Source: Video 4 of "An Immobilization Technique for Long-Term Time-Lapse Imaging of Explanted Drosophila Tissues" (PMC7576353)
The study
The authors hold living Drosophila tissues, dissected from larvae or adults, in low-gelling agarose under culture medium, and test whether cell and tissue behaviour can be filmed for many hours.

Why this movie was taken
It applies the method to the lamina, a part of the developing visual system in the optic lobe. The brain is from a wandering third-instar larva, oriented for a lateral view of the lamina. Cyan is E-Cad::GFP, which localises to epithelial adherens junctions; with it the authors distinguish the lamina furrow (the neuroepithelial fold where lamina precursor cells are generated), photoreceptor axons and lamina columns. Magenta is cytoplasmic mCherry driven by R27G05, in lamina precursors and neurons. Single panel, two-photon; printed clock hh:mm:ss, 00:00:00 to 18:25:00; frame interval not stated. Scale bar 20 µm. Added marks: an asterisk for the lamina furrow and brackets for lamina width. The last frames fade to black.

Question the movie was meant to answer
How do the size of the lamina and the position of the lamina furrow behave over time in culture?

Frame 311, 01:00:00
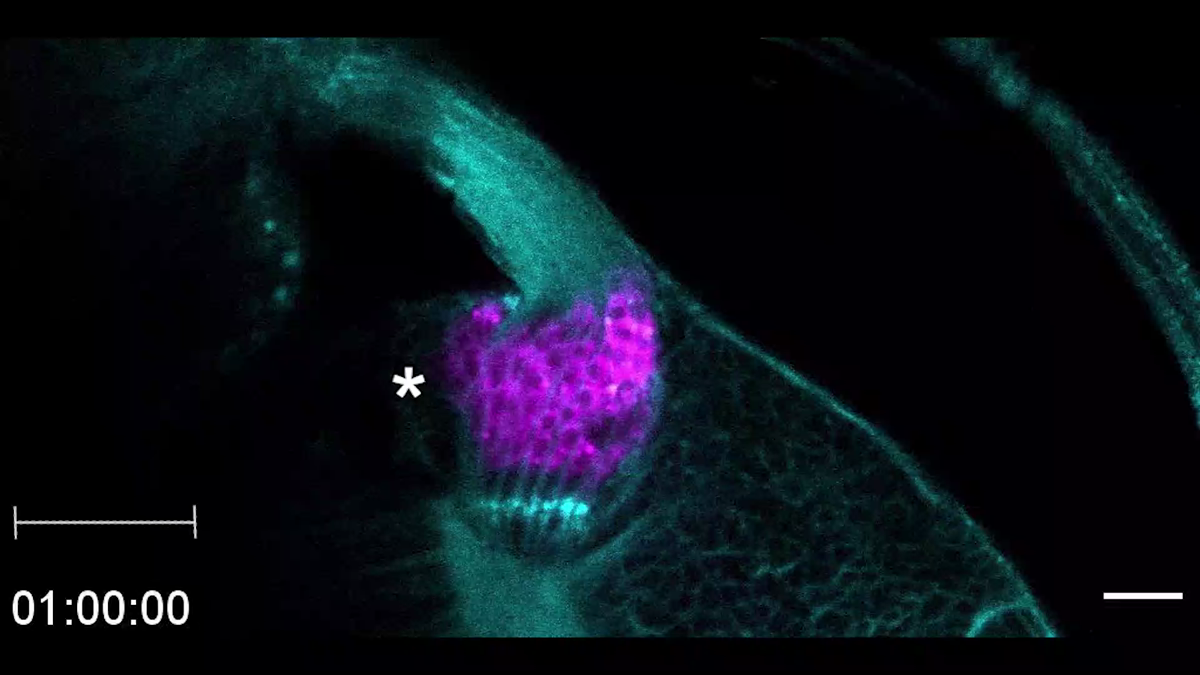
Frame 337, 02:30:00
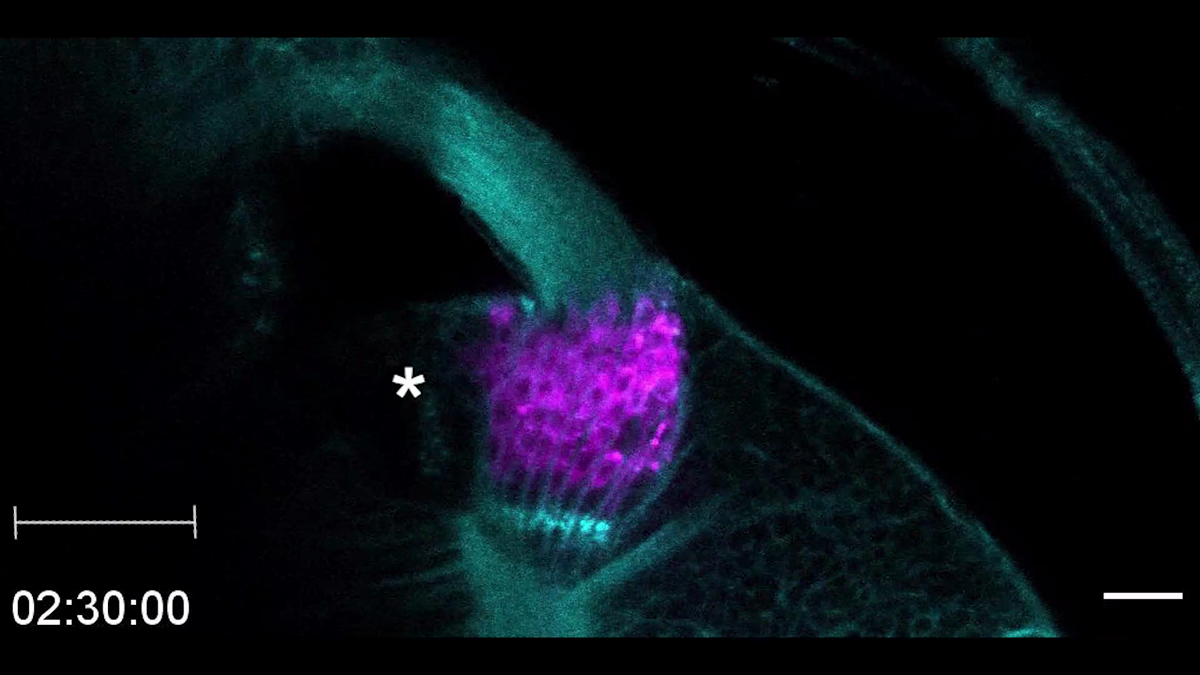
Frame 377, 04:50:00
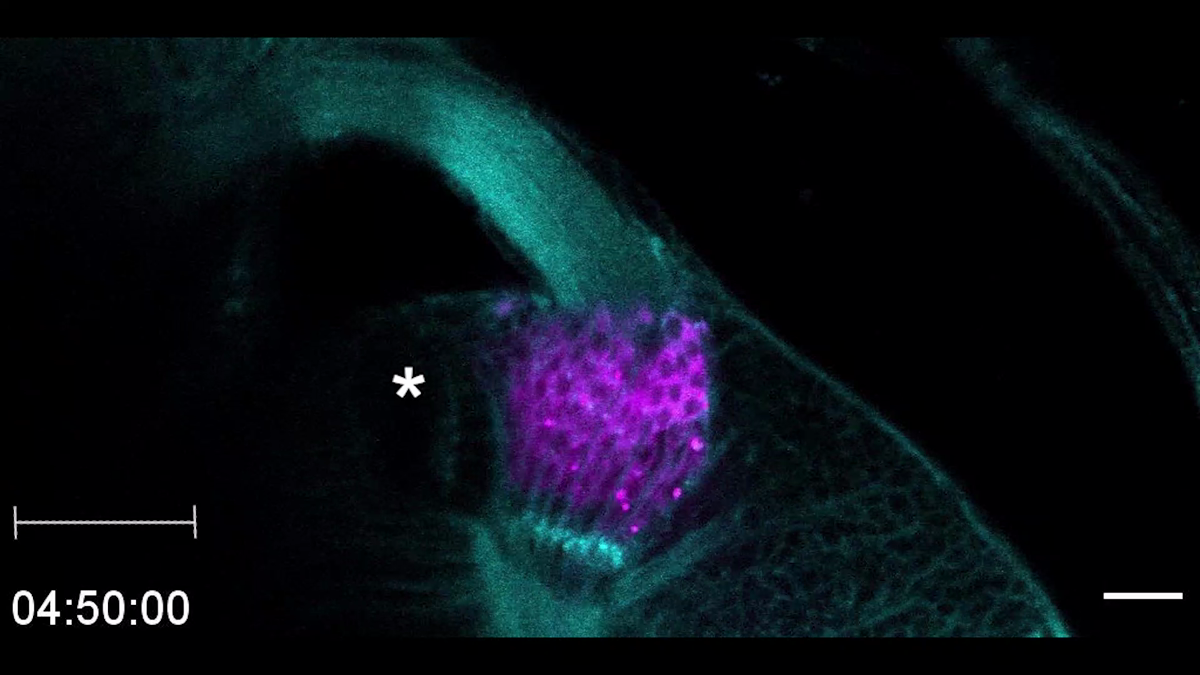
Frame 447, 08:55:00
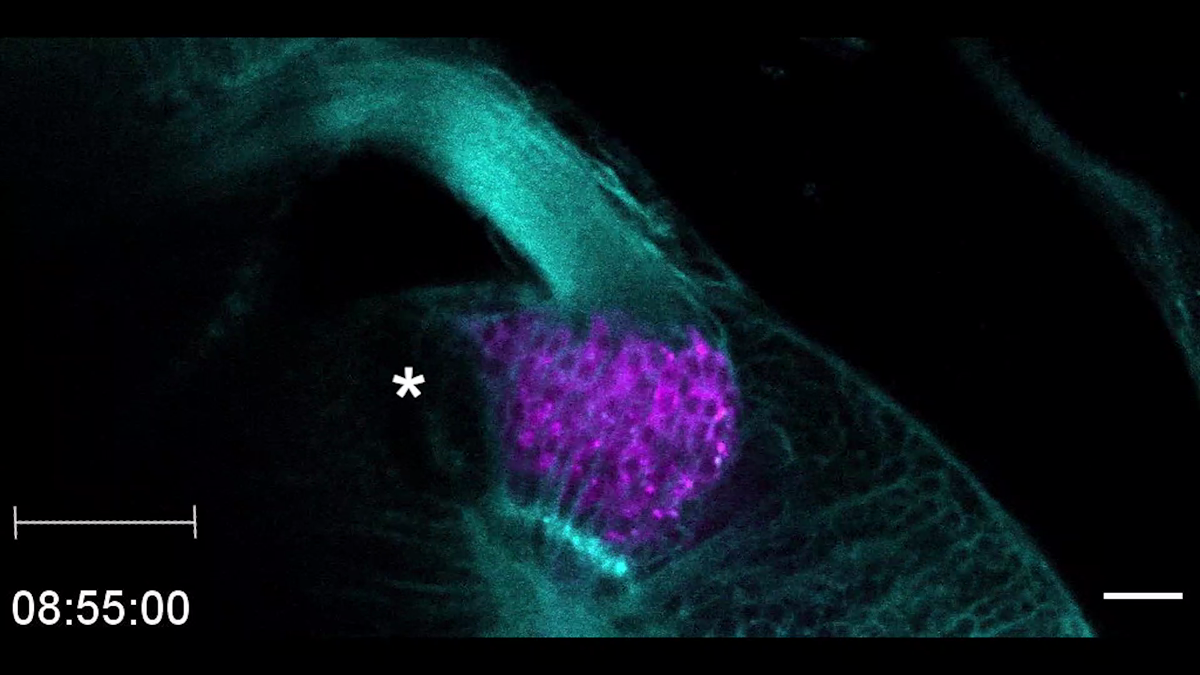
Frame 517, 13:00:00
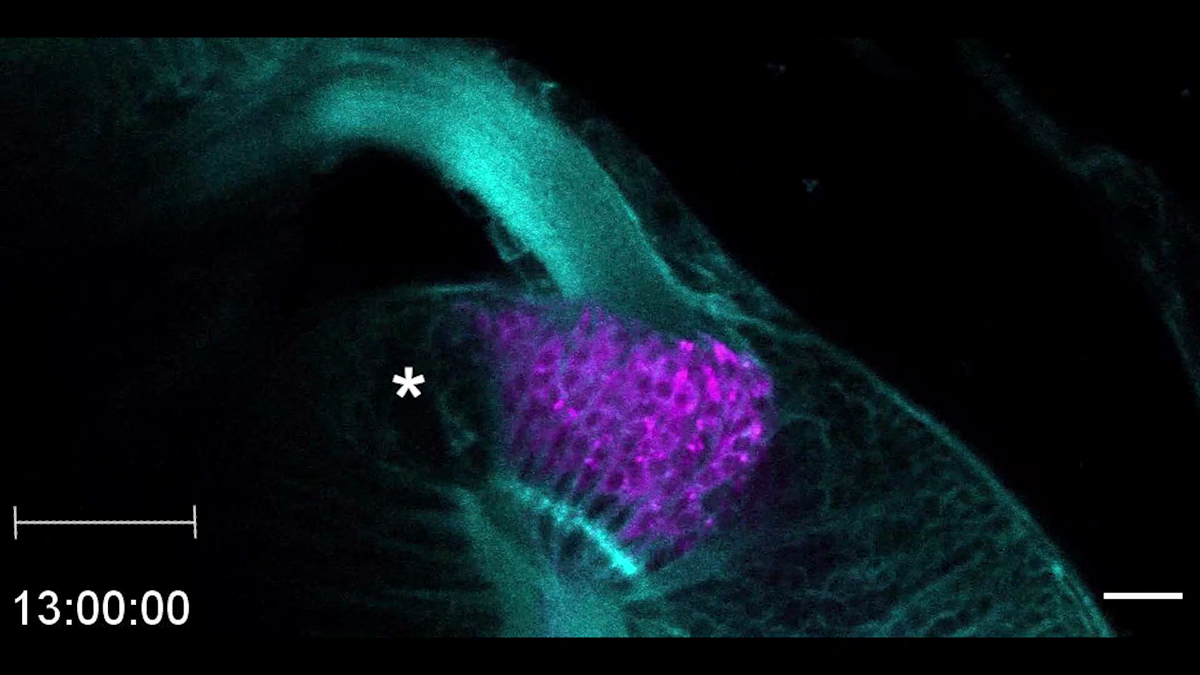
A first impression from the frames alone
The lamina shears into a wedge instead of rotating as a block, and its oldest columns lengthen. The notes attribute the tilt of the terminal row mainly to rotation or tilting. By eye, the parts turn by different amounts. The terminal row goes from nearly level to about 40°, but the distal edge of the labelled cells turns only about 15° and the stalk hardly changes direction. The row appears to hinge near its furrow-side end while its older end travels roughly 25 µm. The distance from stalk to terminals at the older edge grows from roughly 58 to 70 µm, while on the furrow side it stays near 50 µm. A rigid in-plane rotation cannot give these unequal angles. Inference: older columns may elongate as their neurons enlarge and the neuropil forms, so an age gradient in column length would tilt the plexus. This is a different reading from whole-explant tilt and from pupal lamina rotation. A changing slice through a curved lamina could still mimic it, and these lengths are rough.

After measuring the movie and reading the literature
Fly lamina tilts unevenly; column lengthening unproven
In one cultured fly brain, the row of light-receptor axon endings tilts by about 42 degrees over 18 hours while neighbouring parts turn less, but whether the oldest cell columns lengthen, sink or merely leave the imaged plane cannot be settled from this movie.

The test this finding most needs, following identified columns in three dimensions, cannot be run on a single printed view. Two-dimensional tracking of column material was run and conflicted with the outline measurements. I therefore cannot say whether older columns lengthen.

The lamina receives photoreceptor axons and adds columns at a furrow, so columns are older farther from it. In the one lamina that could be measured, the row of probable R1-R6 terminals turns 42° on screen, 35° of it by about 9 h and nearly all by 13 h. The stalk and brain surface turn a few degrees the other way. Two of two tracked patches of the row agree that its older end sinks more than its middle. A simple in-plane rotation of the whole explant is excluded.

The reader's unequal angles hold only in part. The distal edge turns 25-36° depending on the part fitted, not 15°, and most of the wedge exists at the start on two of three definitions. Column axes turn less than the row, 17-24°, although fibre signals are noisy in mid-movie.

On length the evidence divides. From row end to distal outline the distance grows only 2 µm by 13 h, then 4 µm more after tilting stops; middle and furrow-side chords gain a similar total. But one tracked posterior patch sinks about half as far as the row end, giving roughly 10 µm of added separation by 9 h. It also shows that the outline corner is not fixed tissue. A denser grid kept 83 of 384 tracks; cyan suggests posterior stretch at 5-9 h and red suggests none. No age gradient could be tested in tracked material.

My leading reading, at 45%, is local deformation as the posterior lamina is displaced; the authors already report that displacement, and Fig. 3C shows the tilted end state without comment. Its cause is untested. Against it, tilting stops while area grows, and counted terminals rise only from 6 to 7. Changing pose or optical section is nearly as likely: medulla texture changes, tissue beyond the row turns, and drift correction was used. Lengthening of old columns as the cause stands at about 15%.

One of two Video_5 sequences tilts the same way by hand reading; the other stays nearly level. The literature searched gave no measurement of this tilt, but that sample is limited.

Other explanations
(a) Change of explant pose or optical section, about 35%. FOR: most tilt falls in the first 9 h while the field shifts right and down; medulla texture changes; tissue beyond the row also turns about 15°; medulla and brain-surface patches shift 19-27 µm right by 9 h; most patch tracks are lost; the authors list sinking as a cause of drift and used 3D drift correction. AGAINST: stalk and surface turn slightly the other way, so a single in-plane rotation fails; one Video_5 sequence tilts likewise. (b) Older columns lengthen and so tilt the row (first reader), about 15%. FOR: the one posterior track at +10 µm by 9 h, and posterior cyan stretch at 5-9 h. AGAINST: outline length rises only 2 µm during the tilt; middle and furrow-side chords rise by a similar total; red tracks at 5-9 h show no stretch; with a fixed distal edge a 25 µm row needs about 17 µm of differential length. An age gradient was not testable in tracked material because middle and furrow-side tracks failed. (c) Early pupal-type reorientation, about 5%: no staging marker.

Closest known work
Nearest: PMC7576353 (source, opened), same movie: reports growth and posterior displacement of older columns. What is left: the row's tilt as a number and the unequal turning of its parts, in one lamina. PMC6107658 (opened at search words): same old-to-young order of axons at the plexus, no tilt over time in the passages read. PMC9507128 and PMC9507125 (opened at search words): young-to-old columns in cross-section, on patterning and neuron number; no live tilt in the passages read. PMC5936066 and PMC8097104 (opened at search words): optic lobe metamorphosis and compartments; no lamina rotation in the passages returned. Early pupal lamina rotation is recalled only; three searches did not find it.

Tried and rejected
My own first claim, that both ends of the older columns sink together at constant length, rested on the outline corner moving 21.6 µm down against 18.9 for the row end; patch tracking contradicted it, so it is withdrawn. Dense optical flow missed the row's turn despite small forward-backward error. Streamline tracing failed in many frames. Fixed-direction posterior chords jumped. Grid tracking kept 83 of 384 tracks and disagreed between channels. Automatic glial fits in Video_5 were unstable. Patch tracking of the stalk edge and of middle, furrow-side and posterior proximal lamina failed the return test (errors 6.6-24 µm). The clip is frozen until about frame 291 and again near the end.

